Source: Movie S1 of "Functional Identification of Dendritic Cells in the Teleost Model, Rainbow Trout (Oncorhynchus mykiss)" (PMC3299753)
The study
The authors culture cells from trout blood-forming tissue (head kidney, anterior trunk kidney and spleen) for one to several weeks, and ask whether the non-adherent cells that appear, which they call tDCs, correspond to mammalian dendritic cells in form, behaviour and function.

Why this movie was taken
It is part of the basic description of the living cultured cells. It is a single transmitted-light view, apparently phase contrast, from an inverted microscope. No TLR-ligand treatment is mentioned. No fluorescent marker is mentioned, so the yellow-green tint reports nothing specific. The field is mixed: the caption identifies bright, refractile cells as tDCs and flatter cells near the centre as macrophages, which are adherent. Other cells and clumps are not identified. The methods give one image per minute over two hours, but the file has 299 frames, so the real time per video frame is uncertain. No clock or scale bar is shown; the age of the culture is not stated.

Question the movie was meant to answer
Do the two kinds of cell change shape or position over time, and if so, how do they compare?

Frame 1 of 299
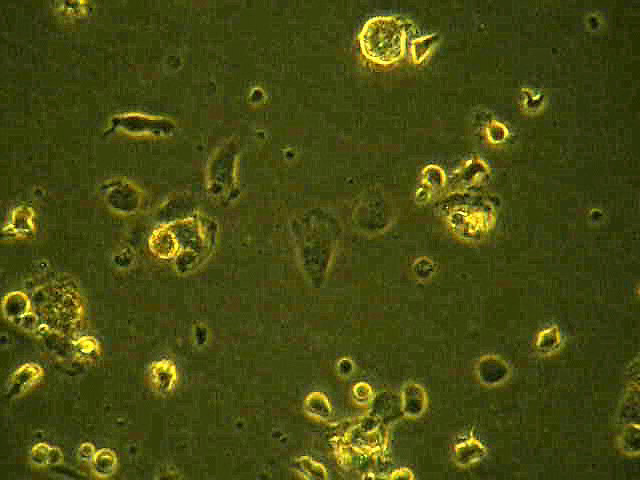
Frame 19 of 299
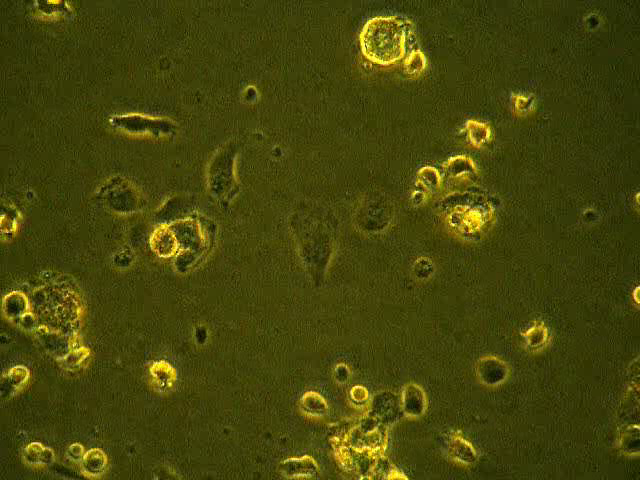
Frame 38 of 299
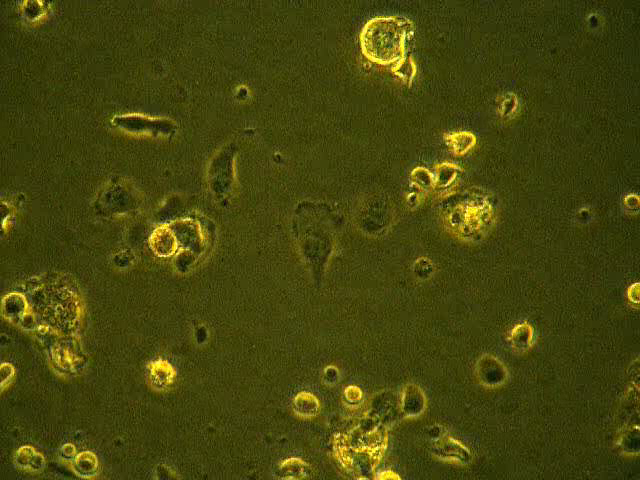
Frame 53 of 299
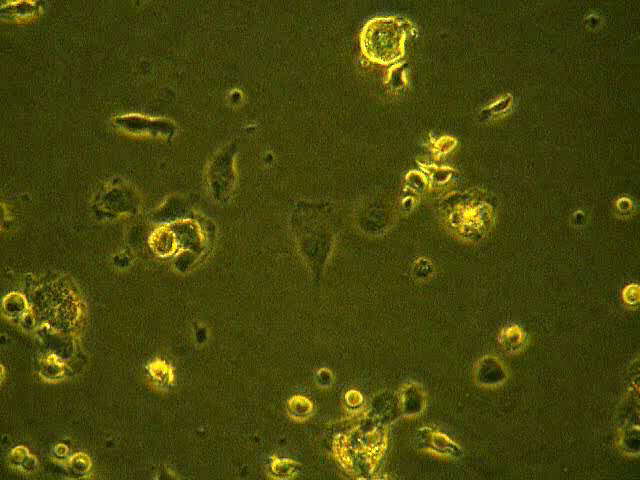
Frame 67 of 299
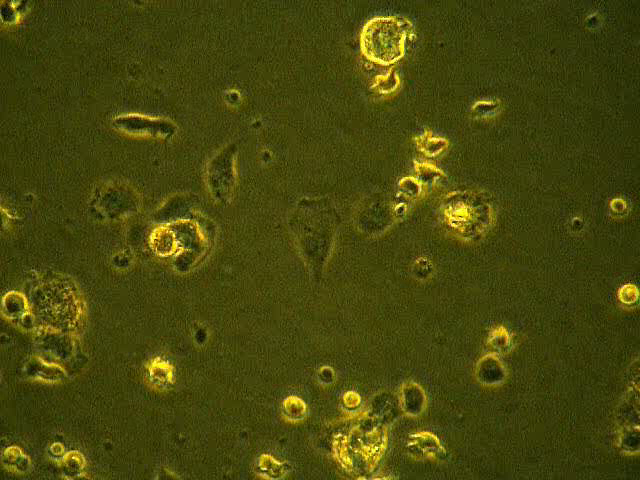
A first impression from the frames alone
A tDC and a small companion body travel together, then both stop at the macrophage. Seen: a small body already lies just below the crescent-shaped tDC at frame 1. The two keep nearly the same relative position as they move toward the rounder macrophage, reach its margin by about 81-98, and then barely move to 299, although the tDC still changes shape and other tDCs travel on. This suggests the body came with this tDC, weakening the notes' suggestion that it was pinched off the bridging tDC around 140, though it is briefly hidden near 120-137. Inference: the pair may be tethered and captured by adhesion to the macrophage or its deposited matrix. The body also persists beside a presumed phagocyte with no visible engulfment.

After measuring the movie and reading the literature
Linked pair drifts, then lodges against macrophage
In one trout blood-cell culture, a bright cell and a small oval body stay a fixed distance apart, move left like the other loose objects, and stop together at the edge of a flat macrophage; whether they were carried there or crawled, and what held them, is untested.

Two tests that would settle the cause cannot be run: there are no inert beads to measure flow and no dyes or adhesion blocking. A third, for shared speed fluctuations among loose objects, came out unsupportive: median correlation -0.12 and 0.11 over 28 unlinked pairs. What follows is one pair and one stop.

Trout haematopoietic cultures contain loose cells lying over flat adherent macrophages. The first reader saw a crescent-shaped bright cell and a small oval body travel together and stop at a round macrophage. That holds. Three of three trackers follow the same body through all 299 frames, so it was not pinched off from the bridging tDC near 140, which only overlaps it. Its distance to the crescent is 20.7 px with a standard deviation of 0.9 px; four of four comparison pairs vary far more. After the stop their vertical wander correlates at 0.90, though horizontal wander does not exceed chance. A link is likely, but a third bright band between them means they could be parts of one cell.

The stop follows contact, gradually. The body meets the macrophage halo at about 60-67 by eye, slows while sliding along the margin and halts by about 98. The crescent slows later, by about 100-105.

Fourteen of fourteen tracked movers, and 109 of 114 surveyed clusters, go left, while adherent landmarks stay put. Five of six round or dot-like objects move at 0.30-0.45 px per frame and one at 0.14; the pair moves at 0.38-0.40; six process-bearing tDCs at 0.49-0.74. I therefore favour steady drift followed by lodging, at only about 50%. Against it, the crescent changes shape more than four round cells and about as much as one tDC, so it may be alive and crawling.

Specific capture by the macrophage is not established. Two of nine approaches to adherent cells ended in a stop, and one of three visitors to this macrophage stayed. A round cell also stopped with no cell visible beside it.

The paper calls the right-to-left motion active and does not describe the pair or the stop in the passages read; no opened figure shows it. Tethering to macrophages without uptake is known in kind. The practical remainder is a caution for this movie only: round cells and specks share the tDCs' direction, so that direction alone does not show active migration. Inert beads, plus membrane and nuclear dyes, would test it.

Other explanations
1) A motile tDC tows a fragment or dead cell and is retained at the macrophage (about 25%, raised). For: shape change like tDC_low, no shared-flow fluctuations, fixed spacing. Against: speed as the round objects, no slender processes seen, body slows before the crescent; 1 of 3 visitors retained.
2) Crescent, band and body are parts of one cell, or of one fragmenting cell (about 20%). For: 20.7 px spacing, band between, locked vertical wander. Against: a dark gap and separate halo; not resolvable without membrane and nuclear dyes.
3) Coincidence, two unlinked objects lodging separately (about 5%). Against: SD 0.9 px over 299 frames and vertical r 0.90 after the stop.
4) Body pinched off near 140: excluded by continuous tracking.
5) Stage drift or decoding artefact: excluded by landmarks.

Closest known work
Nearest: PMC4669813 (opened, passages): Mer tethers apoptotic cells to the macrophage surface, separable from engulfment. Same: objects held at a macrophage without uptake. Differs: identified apoptotic targets in a defined assay; here the body is unidentified and nothing shows a receptor.
PMC2275831 (opened, passages): mouse thymic rosettes of lymphoid cells on macrophages or dendritic cells; isolated complexes, no live arrival.
PMC3299753 (opened): same movie; leftward motion called active; pair and stop not described.
PMC8415484 (opened, passages): salmon adherent head-kidney leukocytes; nothing matching in the passages found.
PMC3174955 (abstract opening only): bacteria carried on the neutrophil uropod.
Left as new: only this single trout example, a pair arriving and staying. Drift searches gave nothing relevant.

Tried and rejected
First tracking used wrong seed coordinates and was discarded for a check. Macrophage edge tracking failed after frame 80 (match 0.36-0.74), so contact is by eye. Shared-fluctuation test for flow: not supportive. The a check count (311 of 322 left, 8 right) held several detections per cell; grouped into clusters it is 109 of 114. Rejected: pinch-off near 140, stage drift. No engulfment seen to frame 299, in one phase-contrast plane only.

